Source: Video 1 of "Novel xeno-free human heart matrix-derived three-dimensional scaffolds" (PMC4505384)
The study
The authors make porous 3D scaffolds from decellularized human heart extracellular matrix, seed them with human cardiac cells, and test cell survival, cell distribution and electrical and mechanical function in them.

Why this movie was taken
It shows the cardiomyocytes in flat (2D) culture on gelatin, without a scaffold, alongside other movies of cells in 3D scaffolds. The cells are purchased human iPSC-derived cardiomyocytes (iCell) that express monomeric red fluorescent protein under the endogenous Myh6 promoter, so red marks cardiomyocytes; it is not a calcium or voltage sensor. No drug treatment is stated for this movie. It is a single fluorescence panel taken with a 40X objective; the paper describes an Olympus IX51 with a DP72 camera for its scaffold videos, probably also used here. The text places the 2D observations at about day 6 of culture, but the exact day of this movie is not given. The frame interval and duration are not stated, and many frames are repeats. The scale bar is 50 pixels, with no conversion to µm.

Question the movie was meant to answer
Do the cardiomyocytes in 2D culture show contractile movement, and if so, how is its timing related between cells across the field?

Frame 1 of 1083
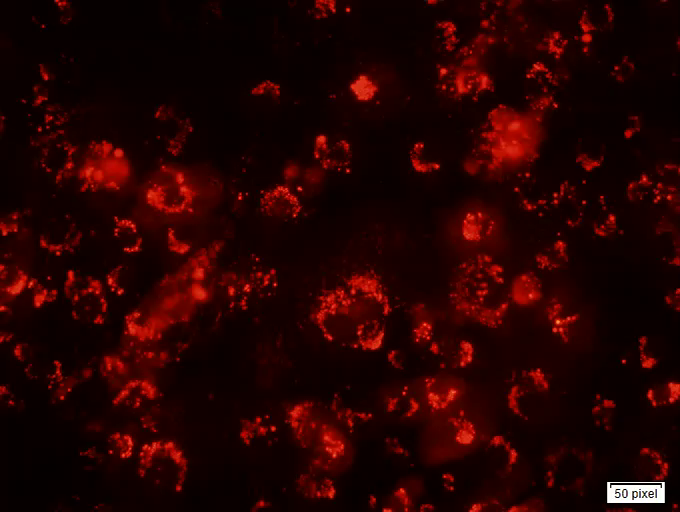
These human iPSC-derived cardiomyocytes form a living muscle sheet on gelatin, and each cell can in principle beat without a nerve or pacing electrode. In such cells, spontaneous depolarization opens L-type calcium channels, calcium release from the sarcoplasmic reticulum follows, and myosin pulls on actin in the sarcomeres until calcium is pumped away and the cell relaxes. Gap junctions can pass the depolarization to neighbours, so the movie asks whether cells beat together, in sequence or independently.

The Myh6-driven mRFP identifies cardiomyocytes and, because it is not a calcium sensor, contraction should appear as displacement of labelled structures rather than as flashes. Many cells carry mRFP in granules arranged as rings or crescents around a dark centre, probably the nucleus. The granules are probably lysosomes or autophagic vesicles, where red fluorescent proteins often accumulate because they resist degradation; they can serve as natural position markers. A few cells show more diffuse label: some are rounded, perhaps poorly spread or stressed, while one elongated profile suggests a spread, rod-like myocyte or several aligned cells. Dim gaps between labelled bodies may hold unlabelled cytoplasm or other cells, so physical contact cannot be judged. One frame also cannot tell contraction from rest.

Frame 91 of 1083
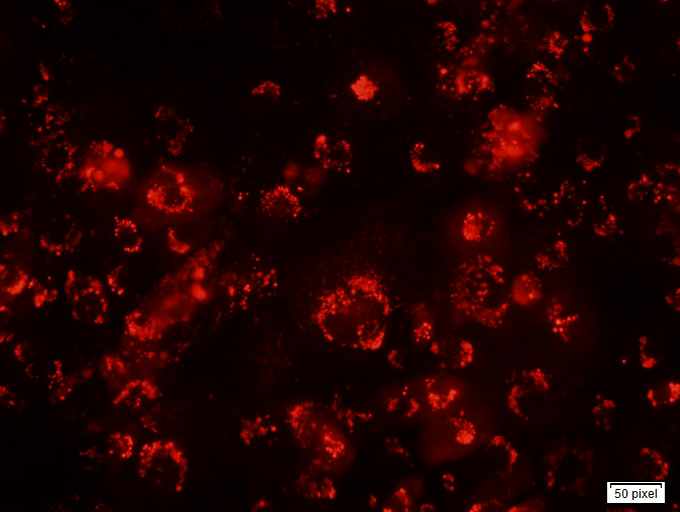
The cardiomyocytes are beating together: the labelled cells complete three contractions in this interval, starting near frames 14, 42 and 73, and frames 1 and 91 look alike because both fall in rest. In each beat granules shift by one to three pixels (against the 50-pixel bar), hold briefly and return. The elongated profile's two bright bodies move toward the large ring-shaped cell while the V-shaped cluster on that cell's other side moves the opposite way, so stage drift cannot explain it. Calcium-triggered sarcomere shortening, then calcium removal and elastic recoil, is the likely cause, although mRFP reports only the movement.

Onsets agree across the field to within about two frames. In iCell cultures some cells beat spontaneously and others are quiescent when studied singly (PMC8699770), so one shared rhythm suggests that gap junctions recruit them, though direct pulling could move some cells.

A large out-of-focus halo also passes over the ring-shaped cell, probably loose mRFP-containing material in the medium. It brightens that cell briefly and is not a response by it.

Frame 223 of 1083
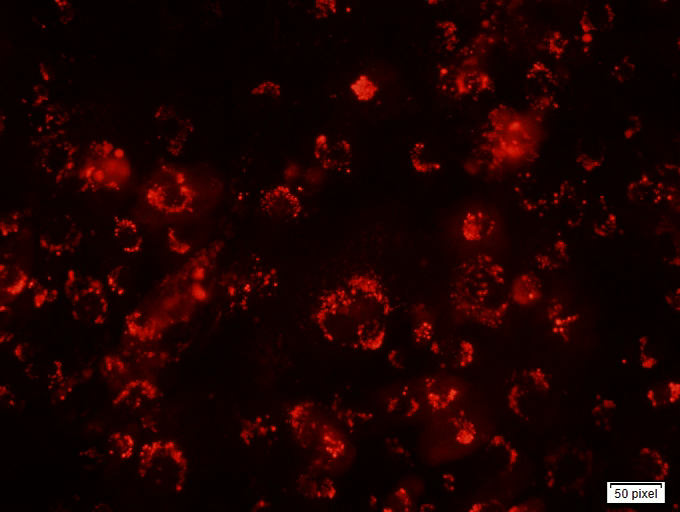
The cardiomyocytes keep one shared rhythm through four more beats, starting near frames 104, 136, 167 and 198, with starts about 31 frames apart. Every clearly moving cell joins each beat, with none skipped, which fits cells driven by a common depolarization better than independent pacemakers. The present frame falls in the resting phase, when troponin–tropomyosin limits myosin's access to actin and the granules return to their earlier spacing.

Cells start together but let go at different times. The branched-granule cell springs back first, the V-shaped cluster next, and the elongated profile's two bright bodies last. The large ring-shaped cell hardly moves at the height of contraction but is tugged aside during this uneven release, so a cell's displacement reflects its neighbours' pull as well as its own shortening.

The diffuse mRFP keeps fading more than the granules, smoothly and without following the beat, which fits photobleaching rather than a change in calcium or Myh6 promoter activity. Tiny mRFP specks drift slowly and steadily through the beats, as loose material in the medium would.

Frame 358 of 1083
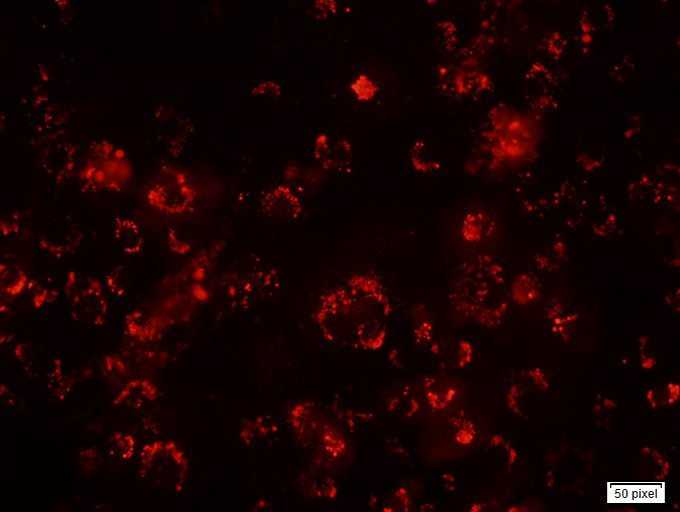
The cardiomyocytes complete four beats, starting near frames 228, 260, 292 and 325, and a fifth is starting at this frame. The V-shaped cluster has already begun its inward shift and the elongated profile's bright bodies are following, so the small differences from the resting pattern mark the foot of a contraction. Intervals of about 31 to 33 frames show a steady pacemaker rhythm, with no dropped or extra beat.

The onset has no consistent direction across the field at this sampling. In other iPSC-derived monolayers impulses travel at roughly 10 cm/s (PMC7844414), so a 40X field should be crossed in only a few milliseconds, and a travelling wave would look simultaneous.

A blurred mRFP-containing body enters near the lower-left edge and now overlaps the small ring-shaped cell there, so the cell's rounder, diffuse look comes from loose material above it, not from contraction. The elongated profile's diffuse label keeps fading while its granules persist, which still fits bleaching.

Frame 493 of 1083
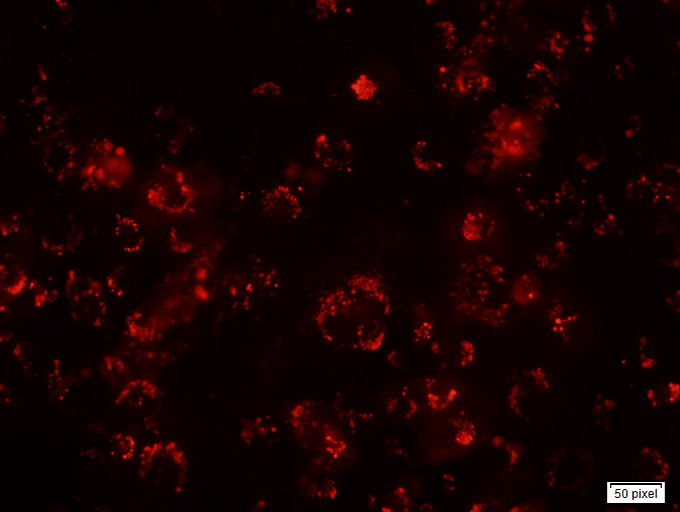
The cardiomyocytes are late in a contraction at this frame, the fifth to start since the previous one (near frames 358, 390, 420, 450 and 483). The elongated profile's two bright bodies are still pulled toward the loose granule cluster while the V-shaped cluster has sprung back, which shows relaxation beginning at different times in different cells. Sarcomeres may stay active longer around the profile because calcium clears later there, or its neighbours may simply resist its recoil less; movement alone cannot separate these. The beat stays regular and includes every clearly moving cell.

The blurred body that entered near the lower left drifts up across the elongated profile and passes its bright bodies near frame 479. Its added light holds the profile's brightness up, and its departure exaggerates the later fade. The profile also shifts a little within its own outline at each beat, so parts of it seem to dim and recover while its total label hardly changes. Neither effect reports calcium.

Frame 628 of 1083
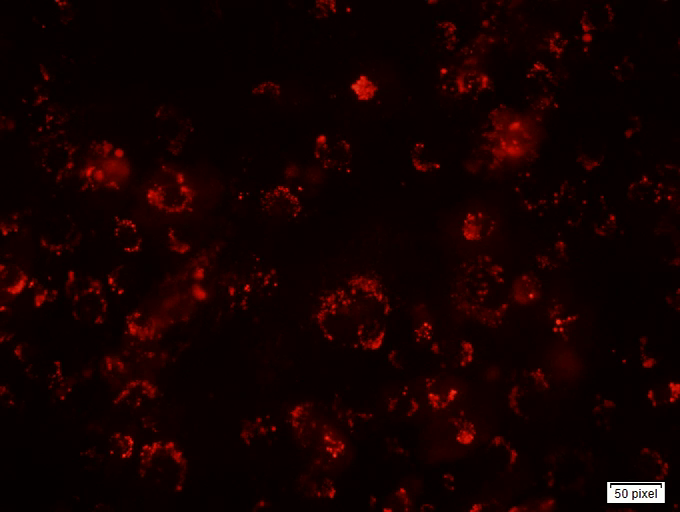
The cardiomyocytes complete four synchronous beats, starting near frames 515, 547, 578 and 613, and have relaxed again by this frame. The elongated profile's two bright bodies have returned from the loose granule cluster to their resting place as calcium is presumably cleared and the stretched cell layer recoils.

Detached, mRFP-containing material drifts through the medium above them. A small blurred body moves steadily away from the rounded cell near the lower edge and past the left side of the neighbouring crescent-shaped cell. Later, a larger blurred body crosses the open space toward the cell with branched granules, travelling about five times faster. A third, having left the elongated profile, drifts away across the upper field and grows fainter. These one-way paths contrast with the to-and-fro motion of the attached cells, which return to the same place after every beat. They fit loose, probably dying cells or fragments carried by fluid flow, perhaps at different heights, rather than contraction or crawling.

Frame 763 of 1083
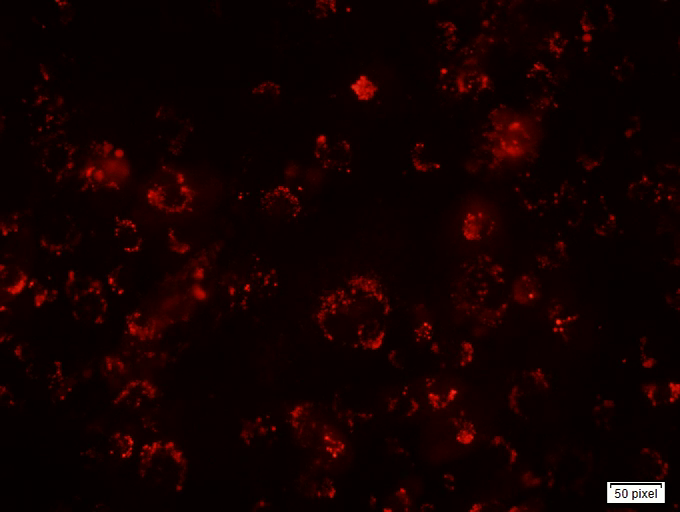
The attached cardiomyocytes beat four more times together, starting near frames 644, 677, 708 and 741, and are at rest at this frame. The large ring-shaped cell and the elongated profile's two bright bodies are therefore where they were at the last resting view. The contraction travel of the bright bodies has not shrunk, so neither the illumination nor the passing material has visibly weakened the beat.

The medium keeps carrying loose mRFP-containing material. The large blurred body passes the cell with branched granules, crosses the rounded, diffusely labelled cell and ends as a halo over the granular cell beyond it, slowing as it goes. The smaller body and a tiny speck drift in roughly the same direction but several times more slowly. Flow slows toward the dish surface, so the faster, blurrier body probably lies higher; convection could drive it, although the source is not visible.

The rounded cell brightens briefly as the body overlaps it, then returns to its earlier level. That is added light from passing material, not a calcium transient or contraction.

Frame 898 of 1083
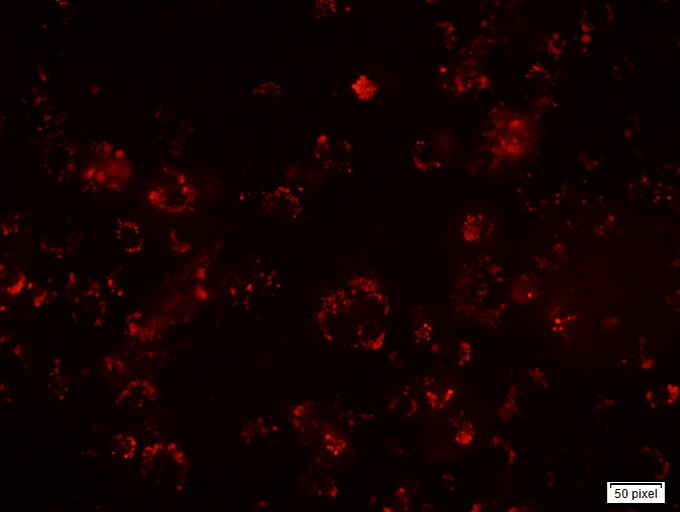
The cardiomyocytes complete four beats, starting near frames 772, 803, 834 and 866, and are caught early in a fifth at this frame. The elongated profile's two bright bodies are moving toward the loose granule cluster while the V-shaped cluster, across the nearly still ring-shaped cell, moves the opposite way. Other cells move in other directions: the small upper crescent and the large diffuse cell beside it shift away from the ring-shaped cell. The sheet is therefore pulled toward several places at once, as expected when linked cells contract unequally and the stronger stretch the weaker. A stage or focus shift could not produce this pattern. Shared timing fits gap-junction coupling, although passive pulling must contribute locally.

Most loose material keeps drifting one way: one blurred body leaves the bright pair near the right edge, another reaches the crescent-shaped cell's lower end, and the large body slows near the small upper crescent, so it may be sinking into slower fluid. A much larger, fainter glow sweeps in rapidly from the right, probably material well above focus; its added light is not a cell response.

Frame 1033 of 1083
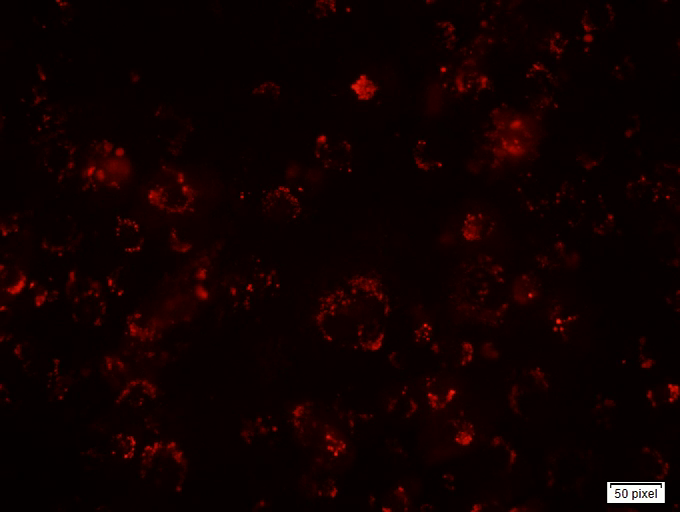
The cardiomyocytes complete three beats, starting near frames 930, 962 and 992, and a fourth, begun near 1025, is under way at this frame. The elongated profile's bright bodies and the small upper crescent are near their full displacement, while the V-shaped cluster is already more than halfway back. That early release explains why the opposing movement looks weak now: the cells start together but relax in a repeatable order. In other iPSC-derived sheets, contraction likewise begins at many sites while relaxation spreads from a central region (PMC7511828); here the order could reflect local calcium clearance or the pull of neighbours.

The fluid above keeps carrying loose mRFP-containing material. One body leaves the crescent-shaped cell, exposing its granular arc, and another approaches the faint cluster above the branched-granule cell. The large body clears the small upper crescent. A small body in the upper left drifts mainly rightward while several others move up and left, so flow is not uniform. Convection, perhaps from warming by the excitation light, could produce this converging pattern without cell crawling.

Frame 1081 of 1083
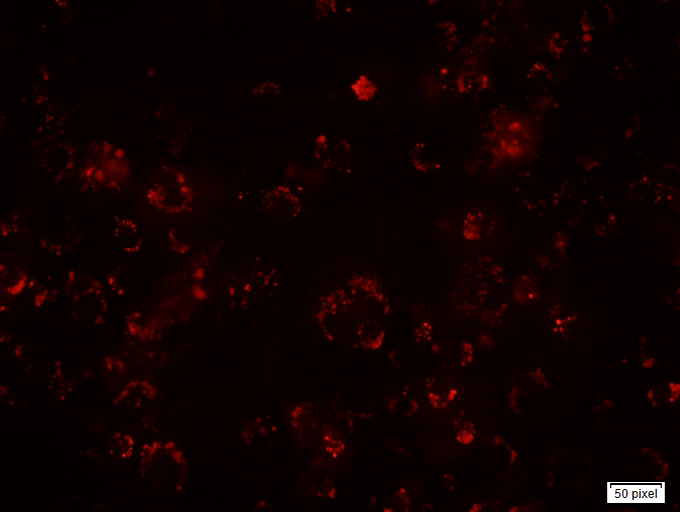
The cardiomyocytes finish the contraction under way at the previous frame, beat once more from about frame 1055, and are relaxed at this frame. The elongated profile's two bright bodies, the loose granule cluster and the small upper crescent have swung back one way, while the V-shaped cluster and the rounded cell beneath it have swung back the other. Recoil in opposite directions fits relaxation, as calcium is presumably cleared and the stretched cell layer and matrix restore their shape. The large ring-shaped cell stays nearly still between these two moments, although it is tugged briefly while its neighbours release.

The interval between beats is still about 31 frames and every clearly moving cell takes part, so the beat persists to the end of the record. Its rate in time and any conduction delay of a few milliseconds remain unknown because the frame interval is not given.

Loose mRFP-containing material keeps drifting: one body now overlaps the faint cluster above the branched-granule cell, adding light to it, while the upper-left speck continues across the main flow.

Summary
Human iPSC-derived cardiomyocytes can beat without a nerve. Depolarization admits calcium, the sarcoplasmic reticulum releases more, sarcomeres shorten, and calcium removal lets the cells relax. Gap junctions can pass the depolarization on. Here Myh6-driven mRFP marks the cells but does not report calcium, so its granules reveal contraction only by moving.

The cells beat together from start to end: 34 contractions, 31.6 ± 1.4 frames apart, none missed by the clearly moving cells. Granules shift by one to three pixels and return. Frames 1, 91, 223, 628, 763 and 1081 fall in rest, 358 and 898 early in a contraction, and 493 and 1033 later in one. The cells stayed attached and did not migrate. Label faded smoothly, mainly in the diffuse pool, probably by bleaching. Loose mRFP-containing material drifted above them throughout. The frame interval is unknown, so none of this converts to seconds.

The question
Yes, the cardiomyocytes in 2D culture contract, and they do so in one shared, regular rhythm. About 85% of the labelled regions tested move clearly at the height of the beat, and onsets at 14 well-tracked sites agree to within about two frames, close to the sampling step used, with no consistent direction of spread. Cells move in different and often opposite directions, so stage or focus shifts cannot explain it. Intervals vary by only about 4–5%, with no trend, and the contraction travel of the best-tracked cells stays about constant. Relaxation is less uniform: the branched-granule cell lets go within about four frames of onset, the V-shaped cluster after about seven, and the elongated profile's bright bodies after about eleven. One-to-one beating fits electrical coupling, but some cells may be pulled passively. Beats per minute and conduction delay cannot be obtained; a delay of a few milliseconds would be hidden.

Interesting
1. Onset is shared but release is staggered in the same order from beat to beat (for example frame 1033, where the V-shaped cluster has largely recoiled while the bright bodies have not). Calcium clearance may differ between cells, or stronger neighbours may hold weaker ones stretched. The order is clear and its cause is not; fast calcium imaging with granule tracking, with and without a myosin inhibitor, would separate these.

2. The large ring-shaped cell hardly moves at the height of contraction (frame 898) but is tugged sideways during relaxation. It could lie where its neighbours' pulls balance until they release unevenly, or be stiff or firmly anchored. The balance idea fits the timing better, with moderate confidence; traction-force imaging would test it.

3. Much mRFP sits in perinuclear granules that outlast the diffuse label (frames 1 and 1081), although the brightest may start near the display limit. mRFP stays fluorescent in lysosomes (PMC3931630), so these may be lysosomes or autophagic vesicles; LAMP1 and LC3 staining would test it.

4. Bodies drift one way above the beating cells, mostly on similar headings but some across them. They may be dead cardiomyocytes or fragments carried by convection. Drift is certain, origin less so; a membrane-impermeant DNA dye would test for death, and tracer beads at varied illumination for convection.

